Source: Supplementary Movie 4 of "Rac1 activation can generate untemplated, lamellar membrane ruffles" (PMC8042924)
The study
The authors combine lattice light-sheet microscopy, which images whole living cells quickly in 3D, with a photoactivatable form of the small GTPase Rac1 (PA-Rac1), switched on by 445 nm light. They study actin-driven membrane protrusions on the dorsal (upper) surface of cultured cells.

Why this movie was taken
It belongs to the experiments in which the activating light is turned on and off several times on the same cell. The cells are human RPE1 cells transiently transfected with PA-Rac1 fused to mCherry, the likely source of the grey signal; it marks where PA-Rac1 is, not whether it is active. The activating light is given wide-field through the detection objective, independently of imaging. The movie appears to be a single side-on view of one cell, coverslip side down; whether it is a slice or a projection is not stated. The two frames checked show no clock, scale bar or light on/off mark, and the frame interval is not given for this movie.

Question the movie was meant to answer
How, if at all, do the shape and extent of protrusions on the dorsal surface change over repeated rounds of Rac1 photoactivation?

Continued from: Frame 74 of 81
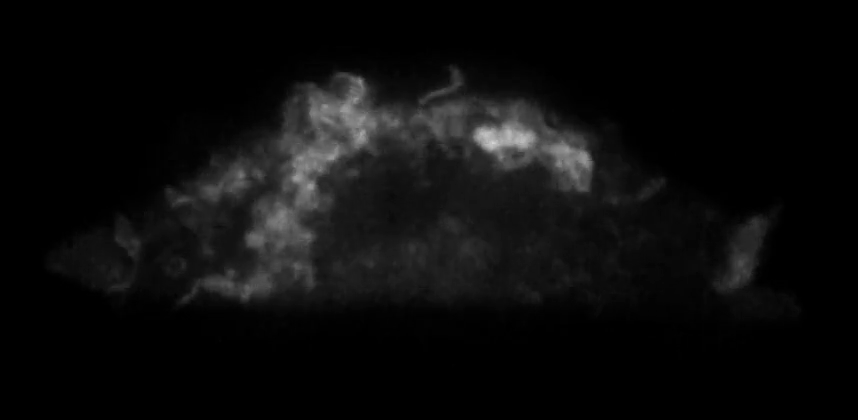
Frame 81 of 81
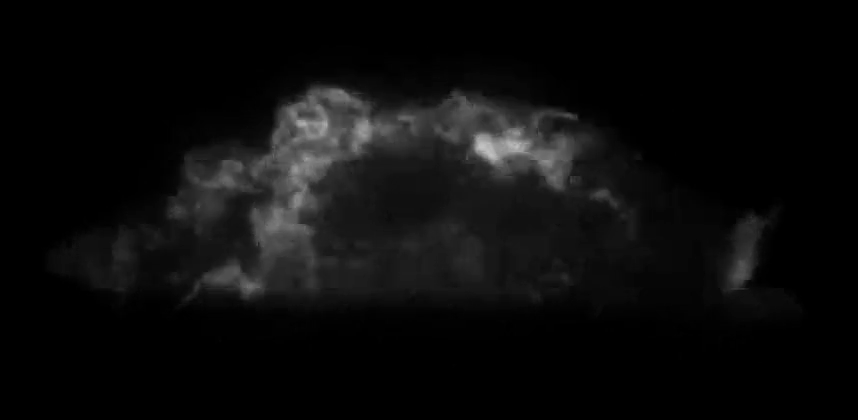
The cell is loosening its packed ruffles on the far shoulder while curling new sheets above them. The PA-Rac1-rich bar and wedge hold until the last step, when the wedge and the bar's outer half dim and spread, leaving a bright core toward the crest. Unfolding would dilute PA-Rac1 this way without any change in its activity. Above them, a pointed flap rises, then thins into a hooked fold that lengthens outward, probably still extended by Arp2/3. The slender crest protrusion shortens to a stub and merges into a rounded mound.

Above the dense mass, the split lobes join into a broad cap that ends with a ring inside it, a possible cup with no visible closure. The far-flank protrusion links into a wavy strip, then shrinks, and the far margin fold narrows.

Visible compression limits fine detail here. The cell ends still ruffling on an unchanged footprint. Supplementary Movie 5 marks no new pulse here, its top view being off nearly to the end and its side view unmarked, so this late ruffling is either independent of the activating light or driven by an unmarked pulse.

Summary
This RPE1 cell repeatedly builds, folds and dismantles dorsal membrane sheets while its attached footprint stays nearly constant. Active Rac1 is known to recruit WAVE, which turns on Arp2/3 to build the branched actin that pushes out such sheets. When assembly stops, disassembly and membrane tension probably let them collapse or pack together. PA-Rac1–mCherry shows where the protein and folded membrane lie, not Rac1 activity.

Times are frame numbers. The study's Supplementary Movie 5 shows what is evidently the same cell with light marks; its clock advances one unit per frame, perhaps a default counter, so real durations are unknown. Many short folds cover the crest and one flank at frame 1. At frame 24 the view flashes once, as stray activating light would make it do, and by 27 broad sheets cover the dorsal surface. The far flank loses its network by 36–40. Ruffles then draw together into a tall column (45–48), which rounds into a dense body (50–63). New sheets rise around 68, the body flattens into a bar by 70, and it partly loosens by 81, when the cell is still ruffling.

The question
The movie, read with its companion, answers this partly. Dorsal protrusions change in both shape and extent: crowded short folds (frame 1) give way to broad sheets (28), then to fewer, larger structures such as the column (48) and packed body (55), and a broad cap with a packed ridge (81). Labelled surface in view shrinks by about a quarter, mostly between 28 and 49, though bleaching may contribute.

One round can be tied to light. Both companion views mark the light on from 24 to 34 and off from 42 to 54. Broad sheets therefore form and lengthen with the light on, and the column and dense body form with it off. The two views disagree between 14 and 23 and around 36–40. At the start they also conflict: the top view is marked on until frame 9, while the side view is unmarked and then off. After 54 the top view stays off and the side view is unmarked. The authors describe that movie as showing collapsed membrane unfurling when photoactivation restarts, but no mark shows which late growth, if any, this is. How the response changes from round to round, and whether the coarsening is cumulative, therefore remains open in one cell without a dark control.

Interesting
1. A far-shoulder ruffle becomes a column, then a dense, PA-Rac1-rich body about 3 µm across, after the light goes off. It probably folds on itself and gathers nearby membrane, since its signal rises by more than a quarter in one step and flaps and internal lobes appear; I am fairly confident. A second dense body appears beside the dense mass in the companion's wider view, outside this one. A membrane dye and an actin marker would separate packed membrane from Rac1 enrichment or a bleb, and blocking myosin II would test whether contraction packs it.

2. Cups and rings recur (38, 51, 70, 81) but never visibly close. They could be macropinocytic cups that often fail, or merely curled ruffles; my confidence in macropinocytosis is low. In macrophages, PA-Rac1-driven cups complete closure only after the light is removed, and many become tubules instead [PMC8203412], so the dark phase is when to look. Fluorescent dextran uptake, imaged in full 3D, would test closure.

3. The lower lobe of the dense mass beside the probable nucleus persists while the folds above it turn over. It may hold an internal PA-Rac1 pool on Golgi or endosomes, or be a lasting crowd of surface folds, which the companion's wider view also resembles; my confidence that it is partly internal is low to moderate. Organelle markers would identify it, and photobleaching it would show whether its PA-Rac1 exchanges with the dorsal folds.

